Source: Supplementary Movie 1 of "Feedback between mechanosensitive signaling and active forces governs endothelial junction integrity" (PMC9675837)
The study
The authors combine a chemo-mechanical computer model with live imaging and electron microscopy of cultured human umbilical vein endothelial cells (HUVECs), to study how cell contractility, VE-cadherin bonds and actin polymerization act on the contacts between neighbouring cells.

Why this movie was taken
It is one of two control movies (no inhibitor; the supplement's label is "contr 01") used for the basic description of junction behaviour. HUVECs were plated on collagen-coated glass-bottomed dishes at 37 °C. Green is GFP-VE-cadherin, the adhesion protein of endothelial cell-cell junctions; red is F-tractin, a reporter for filamentous actin. Single panel, two colours merged, single-slice spinning-disk confocal. One frame per minute, 61 frames, printed clock 0 to 60 min. Scale bar 5 µm. In this imaging series vehicle or drug was added in a pause between the 9th and 10th frames; whether this particular control received vehicle is not stated.

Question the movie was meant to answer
How do VE-cadherin and actin at and near the border between endothelial cells change over about an hour without inhibitor, and how do the two relate in time and place?

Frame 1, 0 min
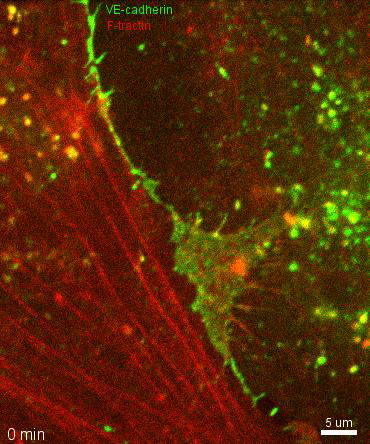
Two endothelial cells meet along a border where VE-cadherin from each membrane binds its partner on the neighbour and, inside the cell, couples through catenins to actin. In endothelium generally, actomyosin bundles pull on these bonds, while branched actin can push out small lamellipodia that overlap the neighbour and allow new VE-cadherin bonds to form. The movie probes how these processes alternate at an uninhibited border over an hour.

The border is already in two states. Along its upper stretch VE-cadherin is packed into a narrow line with short oblique spikes, suggesting local pulling across the contact. Midway it spreads into a diffuse sheet about 10 µm wide, mixed with F-actin and bearing thin actin-containing spikes that point into the right-hand cell's territory. This is probably membrane overlap made by a lamellipodium, perhaps from the left cell, but one frame cannot show its owner or whether it is growing or retracting. Below it the line resumes, then breaks into separate fragments, so adhesion there looks discontinuous.

The left cell carries long stress fibres, several running nearly parallel to the border, so it is probably under tension. The right cell shows few bundles, though reporter expression may differ. Its many VE-cadherin puncta are probably vesicles, whether endocytic or secretory.

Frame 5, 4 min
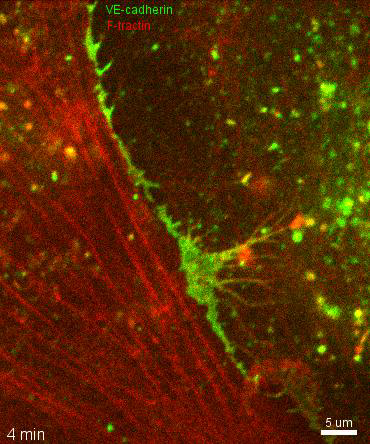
The overlap midway along the border is withdrawing while an actin protrusion advances along the broken lower end. The sheet's free edge pulls back steadily toward the border, narrowing it from over 10 µm to about 5 µm at its core, and its lower part collapses into a line. VE-cadherin brightens by about a fifth as the area shrinks by about a third, while its total in this region barely changes, so existing molecules are mostly being crowded together. Thin actin strands remain where the edge had been, some carrying VE-cadherin; they are probably retraction fibres or tethers still attached to the neighbour. This settles the sheet's direction: it was retracting.

At the lower end, a small F-actin patch with faint VE-cadherin was already present at 0 min, beyond the dark gap around the isolated VE-cadherin fragment. It swells into an F-actin-rich arc by 2 min and covers the gap by 3, looking like a lamellipodium. By 4 min its actin is strongest at the rim, and a faint VE-cadherin sheet spreads behind it into the stretch that was open, so new overlap and bonding may be starting. Which cell sends it out is unclear. The left cell's stress fibres persist throughout.

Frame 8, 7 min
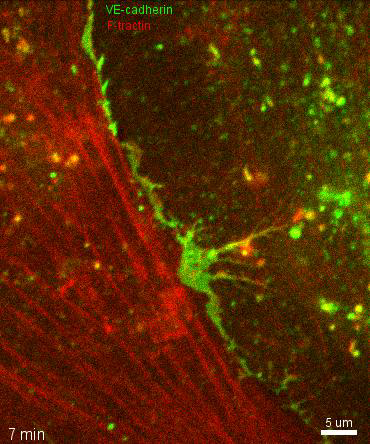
The lower protrusion proves short-lived: its F-actin arc is mostly gone by 5 min, while VE-cadherin stays behind and gathers into thin, irregular strands by 6 to 7 min. Adhesion there now reaches further along the gap but is still broken. The order, actin first and VE-cadherin after, fits a lamellipodium that brings the membranes together so new bonds can form, though VE-cadherin already present may simply have been crowded together.

The midway overlap has slowed its withdrawal and remains a compact plaque. Its fan of tethers thins to a few strands, with the main one still held far out in the neighbour's territory. Above it, a small loop containing VE-cadherin and actin bulges from the formerly straight line, probably a new overlap. Further up, the oblique spikes swing nearly parallel to the border, suggesting that the pull on them has changed direction.

In the left cell, F-actin builds up diffusely beside the plaque by 7 min. This could be contraction or new assembly preceding a protrusion.

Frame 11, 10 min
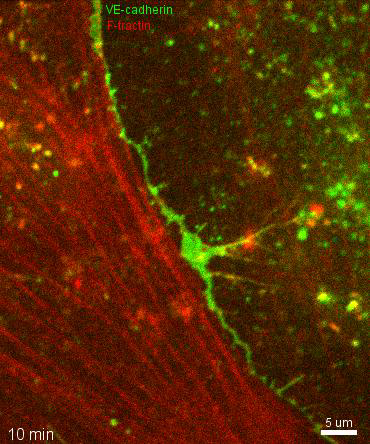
The border is consolidating: areas of overlap are closing down into a narrower, more continuous line of VE-cadherin. The small bulge above the plaque broadens by 8 to 9 min into a thin sheet with F-actin strongest at its outer edge and VE-cadherin behind. By 10 min it has collapsed, leaving a line with a short side branch, so this seems to be a smaller version of the midway retraction. Its speed is uncertain, because the field jumps by almost 1 µm between 9 and 10 min, the point at which the study's CK-666 movie is first labelled with drug. This is probably the addition pause, so more than a minute may have passed. The plaque shrinks further and brightens slightly, and the strand below it condenses, again consistent with crowding of existing molecules. The main tether holds, probably still anchored. At the lower end the fragments are becoming better joined, and a straight VE-cadherin spike now points into the right cell's territory.

In the left cell, the diffuse F-actin compacts at 8 min, looks ring-like at 9 and has largely dispersed by 10, with no protrusion emerging. A transient contractile or assembly pulse now seems likelier than the protrusion I suggested, though a focus shift could contribute to its fading.

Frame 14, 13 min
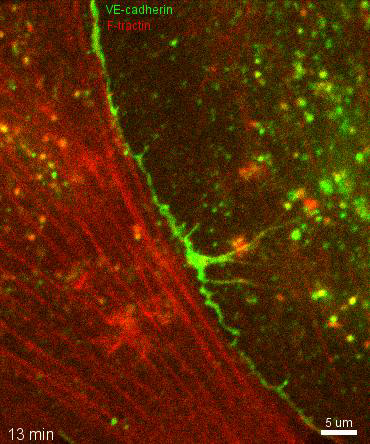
The border keeps tightening: VE-cadherin in the midway plaque collapses into a small bright node where the tethers meet, probably the last stage of the overlap's closure. Landmarks above it, including the side branch and the thickened stretch just above the node, slide about 2 µm along the border toward the lower end, where the spike's base barely moves. The line between node and spike therefore shortens and, from 12 min, becomes kinked and beaded, with a weak spot by 13 min. Slack could be buckling it, although uneven pulling through actin would look similar.

The lower VE-cadherin fragments are now nearly joined, while their spike shortens and another extends beside the node. The main tether persists but bends and fades distally, perhaps losing tension.

In the left cell, a new star-shaped F-actin patch builds over 12 to 13 min, well behind the border. No protrusion accompanies it, so actin pulses there may recur independently of junction growth, while bundles parallel to the border persist.

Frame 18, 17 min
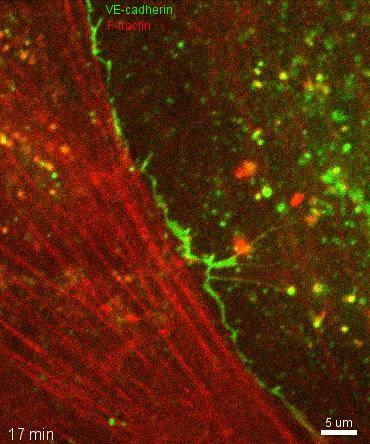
The border shifts from tightening to being pulled unevenly. The VE-cadherin node, still compact at 14 min, stretches along the main tether at 15 and by 16 to 17 splits into a clump on the upper line and a piece at the tether base, joined by a thin bridge. Opposed pulls, from the sliding upper border and the still-anchored tether, would explain this. The tether straightens at 14 to 15 min, so my suggestion that it was going slack was premature; it then bends and fades.

Below the node, the kinked line smooths into a gentle curve, favouring temporary buckling. The upper line, straight at 13 min, becomes stepped and thin in places, with an oblique spike near its top, while its side branch slides another 2 µm or so toward the lower end.

In the left cell, the star-shaped F-actin patch stays broad until 15 to 16 min and shrinks by 17. Bundles along the border persist, but they do not strengthen; beside the thinning upper line the edge F-actin is somewhat weaker than at 10 min. If pull on this stretch is rising, it comes without visible bundle growth, and weakening of the bonds themselves is the alternative.

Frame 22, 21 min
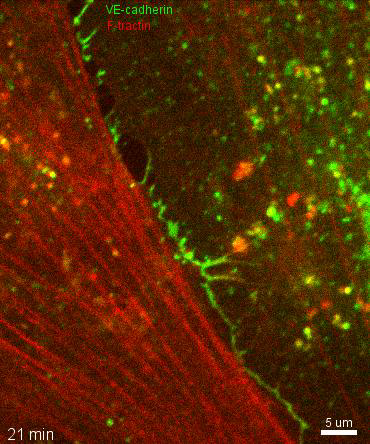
The upper border is losing adhesion and coming apart. A small gap opens at 18 min in the angle between the border and its VE-cadherin side branch, grows steadily to roughly 4 by 6 µm, and is joined by a second gap higher up by 20 to 21 min. Neither reporter's cytoplasmic background fills them, so the cells have probably separated, though a thin membrane outside this optical slice could be missed. Between the gaps, VE-cadherin breaks into puncta and short oblique spikes, probably the surviving attachments, each carrying more load. Stress fibres line the left cell's fairly straight edge, while the right cell's edge is scooped out, with the side branch bending along it. Pulling that exceeds local bond strength is the likeliest cause; bond loss or internalization could contribute. No F-actin-rich protrusion enters the gaps yet.

The long tether loses its distal part, leaving shorter strands, and the VE-cadherin clump beside it becomes beaded. The lower border instead stays largely continuous, and its diffuse end condenses into a line, so failure is local.

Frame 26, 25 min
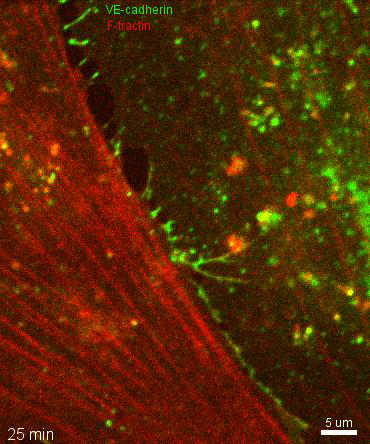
Separation is spreading along the border. The upper gap grows from about 2 by 4 µm to at least 4 by 6 µm, overtaking the lower one, whose growth has slowed. Near the top, the left cell's edge withdraws by 1 to 2 µm, and the remaining VE-cadherin spikes become strands spanning the dark space, some turning nearly perpendicular to the edge. Surviving adhesions are probably being stretched between the cells. The left cell's edge stays lined with F-actin, but no actin-rich protrusion closes either gap.

My earlier reading that failure was local now looks too narrow: from 23 min the lower line detaches from the node, then dims and fragments as it straightens toward the left cell. The node's clump also breaks into puncta, some on the right cell's side. These could be internalized VE-cadherin or torn remnants; nearby vesicles regroup too fast to trace.

Behind the border, the left cell's F-actin patch re-forms at about the same place, brightest at 23 min, again without a protrusion. At the far lower end, a small sheet containing actin and VE-cadherin appears by 24 min and persists, probably a new overlap, though its owner is unclear.

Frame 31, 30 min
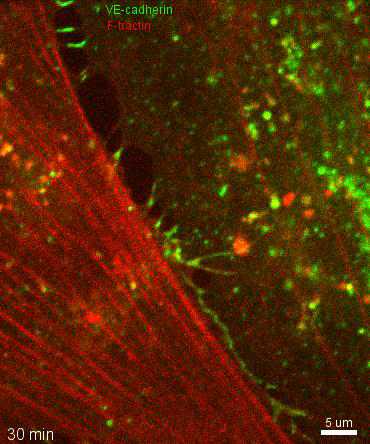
The left cell is probably still pulling on the border, so the load falls on fewer contacts. The upper gap widens again, to roughly 5 by 11 µm, the lower one resumes growing, to about 5 by 8 µm, and by 27 min a third opens below the node, between the tethers and the lower line. F-actin sharpens along the left cell's straightening edge, now that the gaps are already open, while the top VE-cadherin strands turn nearly perpendicular to it. Between the two large gaps, VE-cadherin condenses into one wedge-shaped spike with F-actin at its base, probably a load-bearing attachment.

At 28 min, the left cell pushes a rounded, F-actin-containing bulge about 2 µm into the lower gap, mostly gone by 29. Its shape suggests a bleb, though a brief lamellipodium is possible; no VE-cadherin contact follows. From 29 min diffuse F-actin also gathers inside the left cell's edge, between the spike and the node.

The lower VE-cadherin line becomes continuous but wavy, so the fragmentation I described was at least partly reversible. At its far end, the sheet resolves into branched strands, as earlier overlaps did when closing.

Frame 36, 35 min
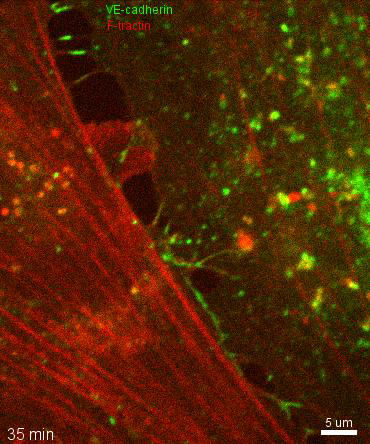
The left cell has begun repairing the border, sending a lamellipodium out from the surviving attachment between the two large gaps. F-actin bursts beside its wedge-shaped VE-cadherin spike at 32 min, reaches the right cell's edge as an arc by 34, and by 35 is a fan about 8 µm across with actin-rich rims advancing into both gaps. Its continuity with the left cell's edge identifies the likely owner, and its speed of a few µm/min fits branched-actin growth, probably Arp2/3-driven. The VE-cadherin spike is carried outward within the fan, and faint VE-cadherin lies where the fan meets the right cell, perhaps new bonding. The remaining adhesion may thus seed repair as well as bear load.

Elsewhere separation continues: the upper gap widens where the fan has not reached, a thin VE-cadherin strand spans its top, and a small new gap opens near the lower end as the VE-cadherin line there dims and breaks. In the left cell, another diffuse F-actin patch builds far behind the border.

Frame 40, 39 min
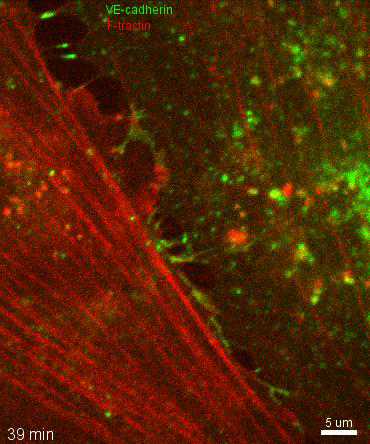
The left cell's lamellipodium is closing the lower gap. Its actin-rich front advances from one lobe, shrinks the gap to a hole about 3 µm wide by 38 min, and fills it by 39, meeting the right cell along a curved contact. Behind the front F-actin thins out, as expected if branched actin assembles at the rim and disassembles behind it. VE-cadherin from the former spike meanwhile spreads into a branched, faint arch along the right cell's edge in the actin's wake, supporting actin-first repair; new bonding and redistribution of existing molecules are both possible.

I said both rims were advancing, but the upper one turns ragged and falls back by 37 min. By 39 the left cell pushes a new lobe into the upper gap beside the thin strand.

Pulling apparently continues: VE-cadherin strands still span the top, and a small gap opens among the puncta above the node. Part of the lower line broadens into a plate containing VE-cadherin and actin, perhaps new overlap. The left cell's distant F-actin patch condenses at 37 min, then disperses.

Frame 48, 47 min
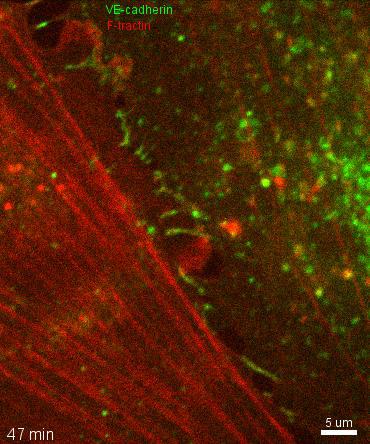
The left cell is resealing the border gap by gap, with F-actin-rich lamellipodia appearing in turn. The lobe in the upper gap swells by 40 min and meets the right cell by 42, at 2 to 3 µm/min, enveloping the VE-cadherin strands in its path; another lobe enters the remaining top gap at 45 and reaches across part of it by 47. Other actin fronts fill the small gap above the old node by 43 to 44 and about two thirds of the gap below it by 47. This last front is already at the outer end of a surviving VE-cadherin tether at 45, next to the stretch just covered, lies along the tether at 46 and spreads about 4 µm in the next minute. It may therefore be the neighbouring protrusion moving on past the tether, so it does not show that adhesions seed repair.

Rim actin fades within a few minutes of contact, leaving branched VE-cadherin segments, so adhesion is still discontinuous and a small hole persists in the upper line. The new border lies 5 to 7 µm ahead of the left cell's persistent edge bundle, so protrusion and contractile bundles coexist.

The lower VE-cadherin plate narrowed and then broke up, so it was not lasting overlap. Gaps also remain at the top and lower end.

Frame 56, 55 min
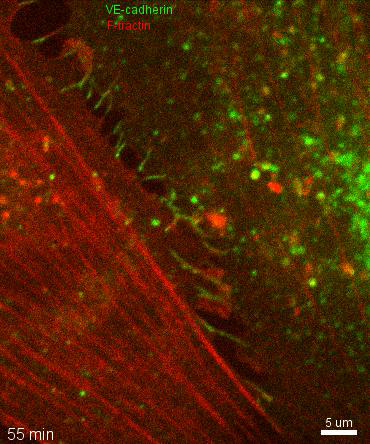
The border is being repaired and pulled apart at the same time, in neighbouring stretches. Below the old node, the left cell's lamellipodium finishes covering the gap: its F-actin rim advances about 4 µm by 51 min, forming an arc against the right cell with a dimmer interior and faint VE-cadherin along it. By 54 the rim has gone and several VE-cadherin strands lie in its wake, pointing across the contact; at 55 fresh F-actin appears between the lower ones. As before, actin comes first, but these strands may combine new bonds with older adhesions.

The upper border that I described as resealing did not hold. The lobe in the top gap keeps an actin rim until 49 min, loses it at 50, and openings appear along its contact by 51 to 52. The hole left in the upper line widens, and from about 50 min the VE-cadherin there breaks into oblique spikes with a row of 1–3 µm gaps between them. The visible part of the top gap nearly triples in area, and strands span openings at the lower end. Contacts thus open where protrusive actin has gone; renewed pulling on immature, sparse bonds probably explains this, with the left cell's edge bundle still in place. A new F-actin arc covers a small gap below the top one at 55, another repair attempt.

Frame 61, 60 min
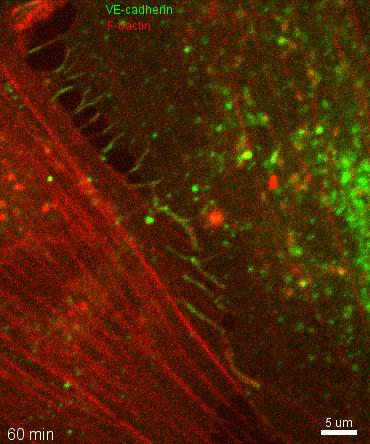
The left cell wins back the lower border while the upper one stays under strain. The F-actin that appeared between the lower VE-cadherin strands spreads within a minute into a rounded lamellipodium, shifts toward the lower end by 57 min and is largely gone by 58. It leaves oblique, partly branched VE-cadherin strands and, by 59 to 60, a thin curved VE-cadherin line with some actin reaching the old lower spike. The gap there is nearly closed, another case of brief actin followed by adhesion that lasts longer, although the older strands had clearly survived from before.

The actin arc near the top gap disappears by 56 min. The small gap it covered stays shut, but the opening beside it doubles in area by 57 and persists, so that repair was only local. The upper row of gaps also partly widens, with VE-cadherin strands spanning it, probably under tension from the left cell's still-present edge bundles. From 58 min a new F-actin-rich protrusion enters the top gap from its left-cell side and fills about half of the visible part by 60.

From 55 to 56 min a dark area more than 4 µm across also opens behind the left cell's edge bundle at the far lower end, as empty of both reporters as the gaps. The cell may be thinning or tearing between its bundles there. Over this hour the uninhibited border never settled: loss and repair kept alternating locally.

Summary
VE-cadherin bonds hold two endothelial cells together while actomyosin tension loads them and actin-driven protrusions renew contact. At 0–10 min a broad membrane overlap withdrew and its VE-cadherin condensed into a bright plaque and a narrow line, at first largely by crowding of existing molecules. From 10 to 17 min the border slid, the plaque closed into a node, and the node split as if pulled from opposite sides. From 18 min gaps opened beside the left cell's F-actin-lined edge and spread by 30 min, leaving VE-cadherin strands bridging the cells. At 32 min the left cell began repair: short-lived F-actin-rich lamellipodia covered several gaps by 47 min and more of the lower border by 51–60 min. VE-cadherin was left behind them as branched, incomplete strands. From about 50 min the upper border reopened after its protrusive actin had faded, and a brief arc at 55 min closed only a small gap. At 60 min the lower border was nearly closed, the upper still had strand-spanned gaps and a new protrusion, and a dark area had opened behind the left cell's lower edge bundle.

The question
The movie answers this partly. It shows clearly that the border cycles locally between linear, overlapping, gapped and repairing states, and that actin relates to VE-cadherin in two ways. Persistent bundles lie along the left cell's edge beside failing adhesion (18–30 min; see 25), but they did not visibly strengthen before the first gaps and sharpened only afterwards (24–28 min). Protrusive actin is transient: it peaks at advancing rims, fades within minutes, and VE-cadherin organizes in its wake (2–7, 32–39, 45–54, 55–60 min). This matches junction-associated intermittent lamellipodia described in HUVECs, whose VE-cadherin plaques cluster as they retract (PMC5738342, PMC7815704). Tension was not measured, new bonding cannot be separated from redistribution, and one border in one optical slice cannot establish cause. The study's other control also goes from a near-continuous VE-cadherin line to fragments, with lamellipodia beyond a thick edge bundle. In both controls the field jumps between 9 and 10 min, probably the addition pause, so an effect of vehicle or handling on the later gaps cannot be excluded.

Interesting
One lamellipodium started beside a surviving VE-cadherin attachment (32 min), and a later one passed along a tether (45–46 min). Remaining adhesions may recruit branched-actin regulators and so seed repair. Other work suggests the opposite trigger, that low local VE-cadherin induces such protrusions (PMC7815704); contacts beside gaps fit both. Confidence is low. In the study's CK-666 movie, with Arp2/3 inhibited, strand-spanned gaps open and are not refilled, which supports branched actin as the repair motor. Imaging active Rac, and cutting individual strands by laser, would test the trigger.

The left cell had the prominent edge bundles and launched the repair protrusions whose owner could be identified. The cell that pulls may also be the one that repairs. Confidence is low to moderate, because reporter expression may differ and overlapping membranes obscure ownership. Mosaic cultures with differently coloured actin reporters and traction-force microscopy would test it.

F-actin patches formed and dispersed repeatedly in the left cell, first near the border (5–9 min), then well behind it at about the same place (12–16, 22–30 and 34–37 min), and only weakly afterwards. None visibly became a protrusion. They could be RhoA-driven contractile pulses or bursts of cortical assembly. The patches are fairly certain; their nature is not, and focus shifts could contribute. Z-stacks with RhoA and myosin reporters would distinguish these.

